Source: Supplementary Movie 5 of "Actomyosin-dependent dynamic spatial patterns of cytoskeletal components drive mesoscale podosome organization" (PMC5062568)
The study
The authors film human dendritic cells, grown from blood monocytes, to study podosomes: small adhesive structures with a dense F-actin core surrounded by integrins and adaptor proteins such as vinculin and talin. Podosomes sit in clusters on the cell's underside, and the authors ask how the podosomes of a cluster relate to one another.

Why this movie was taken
To follow a marked pool of vinculin in a podosome cluster. The untreated cell, in a glass-bottom dish at 37°C, expresses vinculin tagged with tdEos, a protein that switches from green to red fluorescence when hit by 405 nm light. A short 405 nm exposure was given inside the white circle (about 6 µm across). Left: green, non-switched vinculin. Middle: red, switched vinculin, displayed in magenta. Right: both channels merged. Confocal imaging, 60 frames; the printed clock runs from 0.00 to 40.71 s, so about 0.7 s per frame. The exact frame of the 405 nm exposure is not stated. Scale bar 10 µm.

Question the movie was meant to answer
What happens over time to the vinculin switched inside the circle, and where in the cell is it seen?

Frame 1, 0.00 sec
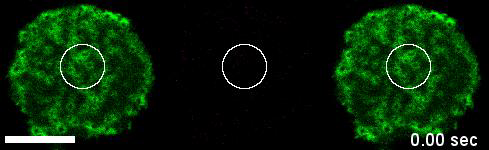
The dendritic cell is gripping the glass through podosomes, each a dense F-actin core that pushes down on the substrate, ringed by integrins that talin and vinculin link to actin filaments radiating from the core. In other work on human dendritic cells vinculin binds the lower set of these filaments, close to the membrane, while a separate upper set carrying myosin IIA spans between podosomes (PMC6858452). Proteins of such rings turn over, with molecules binding, releasing into the cytosol and being replaced while the adhesion persists.

Here unswitched vinculin-tdEos covers the underside of a rounded, well-spread cell about 20 µm across. It forms patches in which small dim pinholes, roughly 1 µm apart, are each bordered by vinculin. These are probably actin cores in a closely packed cluster, though actin is not labelled; the rings are easiest to see near the margin, where neighbours do not crowd them. The wider dim stretches between patches are too broad for single cores. The haze there is probably cytosolic vinculin.

The switched form is essentially absent, even inside the circle, so any later switched signal can be traced to the light pulse. The circle spans probably more than ten podosomes. Switching will mark both bound and freely diffusing vinculin there. Free molecules should leave within seconds, bound ones only as they unbind, and the question is whether vinculin that leaves is captured by podosomes elsewhere.

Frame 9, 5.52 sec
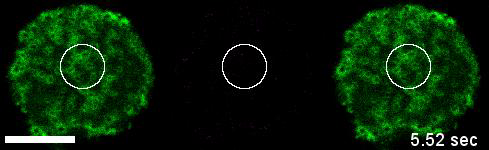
The podosome cluster holds steady over these 5.5 seconds: the same vinculin patches, dim gaps and marginal rings stay in place, and the cell neither spreads nor retracts. No podosome visibly forms or dissolves, as expected for structures known from other work to last minutes. The unswitched signal fades by about a tenth, at the margin and in the centre alike; such a uniform loss, with the pattern unchanged, is bleaching by the imaging light rather than vinculin leaving its adhesions.

A steady pattern does not mean steady molecules. Unswitched vinculin looks the same everywhere, so one molecule leaving a ring as another binds would leave the mesh unchanged; that hidden exchange is what switching a local pool can expose.

Switched vinculin is still absent above scattered background, and the unswitched pool inside the circle is not depleted relative to its surroundings, so the 405 nm pulse has evidently not yet acted. Imaging alone is also not switching tdEos appreciably, which gives a clean baseline. Because the scaffold barely moves, any later rapid spread of switched vinculin would probably reflect molecules moving, not podosomes relocating.

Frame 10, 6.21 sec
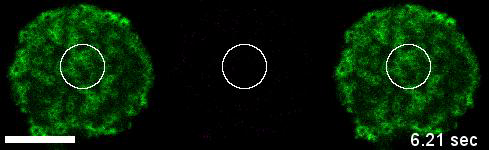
The podosome cluster has not visibly changed over this 0.7-second step: the vinculin patches inside the circle, the dim gaps beside them and the rings at the cell margin keep their places, and their small differences in brightness are no larger than the flicker between neighbouring frames. Switched vinculin is still missing inside the circle and the unswitched pool there is not depleted, so the cell remains in its pre-conversion state.

The interval is far shorter than the life of a podosome, so a stable scaffold is expected. It is long enough, though, for freely diffusing vinculin to travel several micrometres, judging from typical cytosolic protein mobility. The frame interval therefore limits what can be seen next: by the first image after the pulse, some unbound switched vinculin could already have left the circle, whereas the portion held at podosome rings should still mark where it was switched.

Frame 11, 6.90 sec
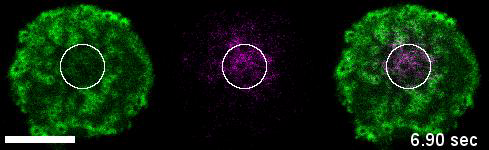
The 405 nm pulse has now acted, splitting the cell's vinculin into two traceable pools. Unswitched vinculin inside the circle falls to about half its level relative to the rest of the cell as the switched form appears there, as expected if the same molecules changed state; the podosome mesh around the circle stays in place, so this loss is not podosome disassembly. The unswitched signal elsewhere brightens by about 15 to 20% in one step, in dim and bright regions alike. That is far too uniform for recruitment to adhesions; it is more likely an effect of the light, perhaps scattered 405 nm returning dark tag molecules to fluorescence.

Switched vinculin is uneven inside the circle, probably because some is held in podosome rings and the mesh between them. It also extends a few micrometres beyond, thinning with distance and weaker on the side toward the scale bar, with a stronger patch just outside the edge where unswitched vinculin is also concentrated. Unbound molecules have probably already diffused out, and some may have bound there. Stray 405 nm light could also have switched vinculin in place, so one frame cannot separate capture from spillover. Little has reached the marginal rings.

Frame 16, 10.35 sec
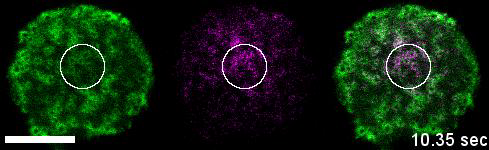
Vinculin from the switched pool is spreading through the whole cell. Over these 3.5 seconds the switched form goes from a local cloud to a thin, speckled signal reaching the margin, rising about fourfold in a zone 4 to 6 µm beyond the circle. Crossing most of a 10 µm radius that fast, while the podosome mesh stays in place, fits diffusion through the cytosol rather than podosome movement. The side toward the scale bar still holds less switched vinculin, even at equal distance from the circle; cell thickness or organelles might explain this.

The circle itself shows no net loss yet. The total switched signal in the focal plane nearly doubles, so molecules switched higher in the cell are probably still arriving, which would mask the departure of free ones. What remains in the circle lies in an arc around a dim gap, matching where vinculin was dense before the pulse, as expected of a ring-bound fraction. Unswitched vinculin recovers there from about half to two thirds of its earlier relative level, evidence of exchange.

The patch just outside the edge gains about half again and is now as dense as the richest part of the circle. Stray light would have marked it all at once, so this later gain favours arrival and capture. Farther out, switched signal overlaps patches rich in unswitched vinculin, including one at the margin about 6 µm away, though cytosol could contribute.

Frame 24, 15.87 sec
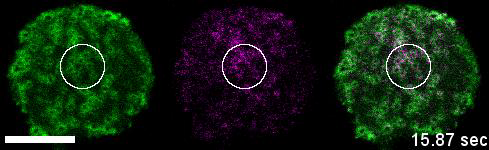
Vinculin redistribution is slowing, and the circle now shows a net loss. Its switched signal falls by about an eighth over these 5.5 seconds while the rest of the cell gains roughly a quarter, including the side toward the scale bar, which was nearly empty before. That side is filling late, so the earlier asymmetry reflected at least partly slow delivery rather than exclusion. Loss in one place with gain elsewhere also argues against bleaching alone.

The slow drain probably reflects bound vinculin unbinding from rings and mesh. Unswitched vinculin has climbed to about 85% of its earlier relative level in the circle, nine seconds after the pulse, so arriving molecules seem to take up vacated sites. The speed is comparable to recovery half-times of about 4 seconds for kindlin-3 and 7.5 seconds for paxillin in mouse dendritic cell podosomes (PMC4179490).

The patch just outside the edge peaks around 14 s and then weakens, as expected of a site that captured switched molecules and is now exchanging them. Averaged over dozens of podosomes more than about 4 µm from the circle, switched vinculin is low over the core, peaks about 0.5 µm away and falls again outside, a ring profile like that of unswitched vinculin. A core could simply exclude free vinculin, but that would not make the signal fall again beyond the ring, so distant podosomes have probably captured it.

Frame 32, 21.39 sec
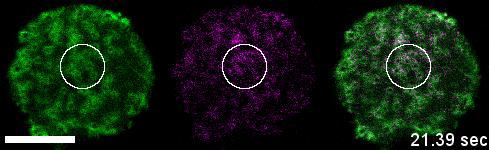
Vinculin is moving toward an even mix of the two pools but has not reached it. The circle loses about another eighth of its switched signal over these 5.5 seconds, slowly and with flicker, while the total in the rest of the cell has stopped rising. Per unswitched molecule the circle still carries nearly 1.8 times as much switched vinculin as elsewhere, down from over twice. The residue lies mostly in its upper half, where vinculin was densest before the pulse, so it is probably bound vinculin that has yet to leave or has rebound locally. The unswitched mesh inside is now within several per cent of its earlier relative level, so most refilling came earlier.

The patch just outside the edge is denser than the circle's average and shows no clear further weakening. Its original molecules may exchange slowly, or incoming switched vinculin may be replacing those that leave.

More telling, the margin patch rich in unswitched vinculin, roughly 6 µm beyond the circle, keeps its switched signal in every frame and at a level plateau. Stray switching is unlikely there, and the overlap fits capture from the cytosol by a distant adhesion, although locally thicker cytoplasm could contribute. The scaffold stays put, so molecules are exchanging between standing structures.

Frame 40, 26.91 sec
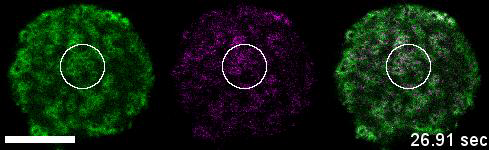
Vinculin exchange has slowed but is not yet at steady state. The circle loses about another tenth of its switched signal over these 5.5 seconds, so that its excess over the rest of the cell, per unswitched molecule, falls to about 1.5 times; what remains is still mostly in its upper half. The patch just outside the edge weakens by a similar or slightly larger amount. Both changes emerge only when several frames are taken together, since single frames flicker as much.

The distant sites are more informative. The vinculin-rich margin patch about 6 µm beyond the circle holds a level plateau, as if its switched molecules now leave as fast as they arrive. The marginal ring near the scale bar, roughly 8 µm away in another direction, is still gaining, by about a quarter, although its unswitched vinculin is not increasing to match. Locally thicker cytoplasm would raise both pools together, so continued capture from a shared cytosolic pool is the better explanation for that ring, and its greater distance probably explains why it fills later. The unswitched mesh and its pinholes hold their places, so the adhesions persist while their vinculin mixes across the cell.

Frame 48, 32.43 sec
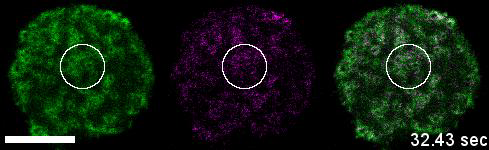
Vinculin continues its slow exchange toward an even mix. Over these 5.5 seconds the circle's switched excess slips a little further, to about 1.4 times the rest of the cell per unswitched molecule, and still favours the upper half. The patch just outside the edge fades too and no longer stands far above other vinculin-rich patches. Both pools dim together across the whole cell, by several per cent near 28 s, which is more likely a small focus or illumination change than vinculin loss; the marginal rings keep their contrast.

The vinculin-rich margin patch about 6 µm beyond the circle keeps its switched signal throughout, which favours continued occupancy by captured molecules over chance noise. The ring near the scale bar also stays above the dim cytoplasm beside it in every frame, with only a brief dip at the end.

The rings stay put but do not all keep the same amount of vinculin. Since the start of the movie some have lost a quarter to a third of their unswitched signal relative to the cell average and others have gained a third or more, gradually, with neighbours tending to change together. This fits the minutes-long oscillations of ring vinculin described in dendritic cells (PMC10202956), so the scaffold is being slowly retuned while its molecules exchange within seconds.

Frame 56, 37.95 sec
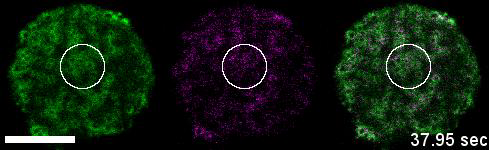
Vinculin's switched pool changes little over these 5.5 seconds, and the unswitched mesh keeps its patches and marginal rings, so the podosomes persist while their molecules probably continue to turn over. The circle's remaining excess declines only slightly, by less than the flicker between neighbouring frames.

What sharpens is where switched vinculin sits. About 3 µm outside the circle it borders a small dim gap, and the same low centre with a brighter surround appears when podosomes across the cell are averaged. This is the pattern expected if podosomes have incorporated it around actin cores, although actin is unlabelled and the signal in any one frame is sparse. The core-to-ring contrast of distant podosomes is now stronger than soon after the pulse, so switched vinculin has shifted from mostly free toward the same bound pattern as the unswitched pool.

The marginal ring near the scale bar carries switched vinculin throughout, strengthening the case for capture about 8 µm away, and the opposite margin patch retains its plateau.

Inside the circle, the faint residue still favours the upper half. It may reflect rebinding at vinculin-rich mesh or a small slowly exchanging fraction.

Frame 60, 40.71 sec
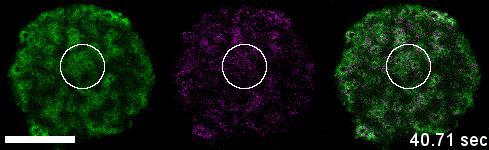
The podosome cluster keeps its layout over these last 2.8 seconds while its vinculin goes on creeping toward full mixing. The circle's switched signal is still slipping, and the marginal ring near the scale bar holds more of it than a few seconds earlier, so the distribution is close to steady but not there.

About 34 seconds after the pulse, switched vinculin inside the circle is no denser than in several mesh patches just beyond it. Relative to unswitched vinculin the circle matches its near surroundings, and only the far margin still has less, so a shallow gradient remains. The circle's upper-half bias lies where unswitched vinculin is also concentrated, so a slowly exchanging fraction is not needed to explain it.

Over the last eight seconds the marginal ring near the scale bar shows switched vinculin in every frame and, taken together, as a ring: low over the dim centre, nearly twice as strong about 0.5 µm out, and falling again beyond, just as its unswitched vinculin does. That is strong evidence that a podosome about 8 µm away has captured molecules switched in the circle, and thicker cytoplasm would not give this shape. Podosomes across the cluster thus appear to draw on a shared, rapidly mixing cytosolic pool while standing still. The movie gives only a rough exchange time, and cannot exclude some direct passage between neighbouring podosomes.

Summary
This dendritic cell grips the glass with a standing array of podosomes whose vinculin exchanges through the cytosol within seconds. Until 6.21 s the vinculin mesh holds its places and switched vinculin is essentially absent. By 6.90 s the pulse has acted: unswitched vinculin in the circle drops to about half its relative level and the switched form appears there, with a thinner halo beyond. By 10.35 s switched molecules reach the margin, too fast for podosome movement and consistent with cytosolic diffusion, while the circle itself shows no net loss yet. The circle then drains gradually to the end, its share of the cell's switched signal falling from about 39% at 6.90 s to about 10% at 40.71 s, close to its share of the cell's underside. Unswitched vinculin refills it with a half-time of about 5 seconds and is back near its earlier relative level by about 27 s. Switched vinculin comes to follow the vinculin-rich rings, including one at the margin about 8 µm away that is still gaining late in the movie. The scaffold persists throughout, so its components turn over while the adhesions remain.

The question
Switched vinculin leaves the circle, spreads through the cell within seconds and becomes concentrated at podosomes elsewhere, near and far. The movie answers this clearly for redistribution: 6.90 s shows the local pool, 10.35 and 15.87 s its spread, and 40.71 s its near-complete mixing. It also gives good evidence that other podosomes incorporate the molecules. Averaged over distant podosomes, switched vinculin is low over the dim core and peaks about 0.5 µm away; the margin patch about 6 µm off stays occupied from 21.39 s; and the ring near the scale bar shows a ring of switched vinculin around its own dim centre by the end. These sites are too far for stray switching to be likely, and thicker cytoplasm would not draw a ring. Actin is unlabelled and direct passage between neighbours is not excluded.

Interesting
Refilling of the circle fits a single time constant of about 7 seconds and is nearly complete, so little vinculin seems firmly held. The speed resembles that of kindlin-3 and paxillin in mouse dendritic cell podosomes, whereas β2 integrin there takes minutes (PMC4179490). Vinculin may thus swap on and off a slower integrin base. I am fairly sure of the speed, but diffusion and unbinding are mixed in it. Single-molecule tracking, or a vinculin mutant that cannot bind talin, would separate them.

The side toward the scale bar has less switched vinculin from the first frame after the pulse and fills later than the opposite side. Organelles or thin cytoplasm may slow delivery there, or the pulse itself may have been uneven. Confidence is low to moderate from one cell; switching free tdEos with an organelle and volume marker would test it.

Over 40 seconds individual rings stay put, yet some lose a quarter or more of their relative unswitched vinculin and others gain a third or more, neighbours tending to change together. This may be part of the minutes-long, wave-like oscillation known in such clusters (PMC10202956), with the number of binding sites changing slowly while molecules exchange fast. The drift is clear, its cause is not. Longer imaging with labelled actin, before and after myosin inhibition, could test it.

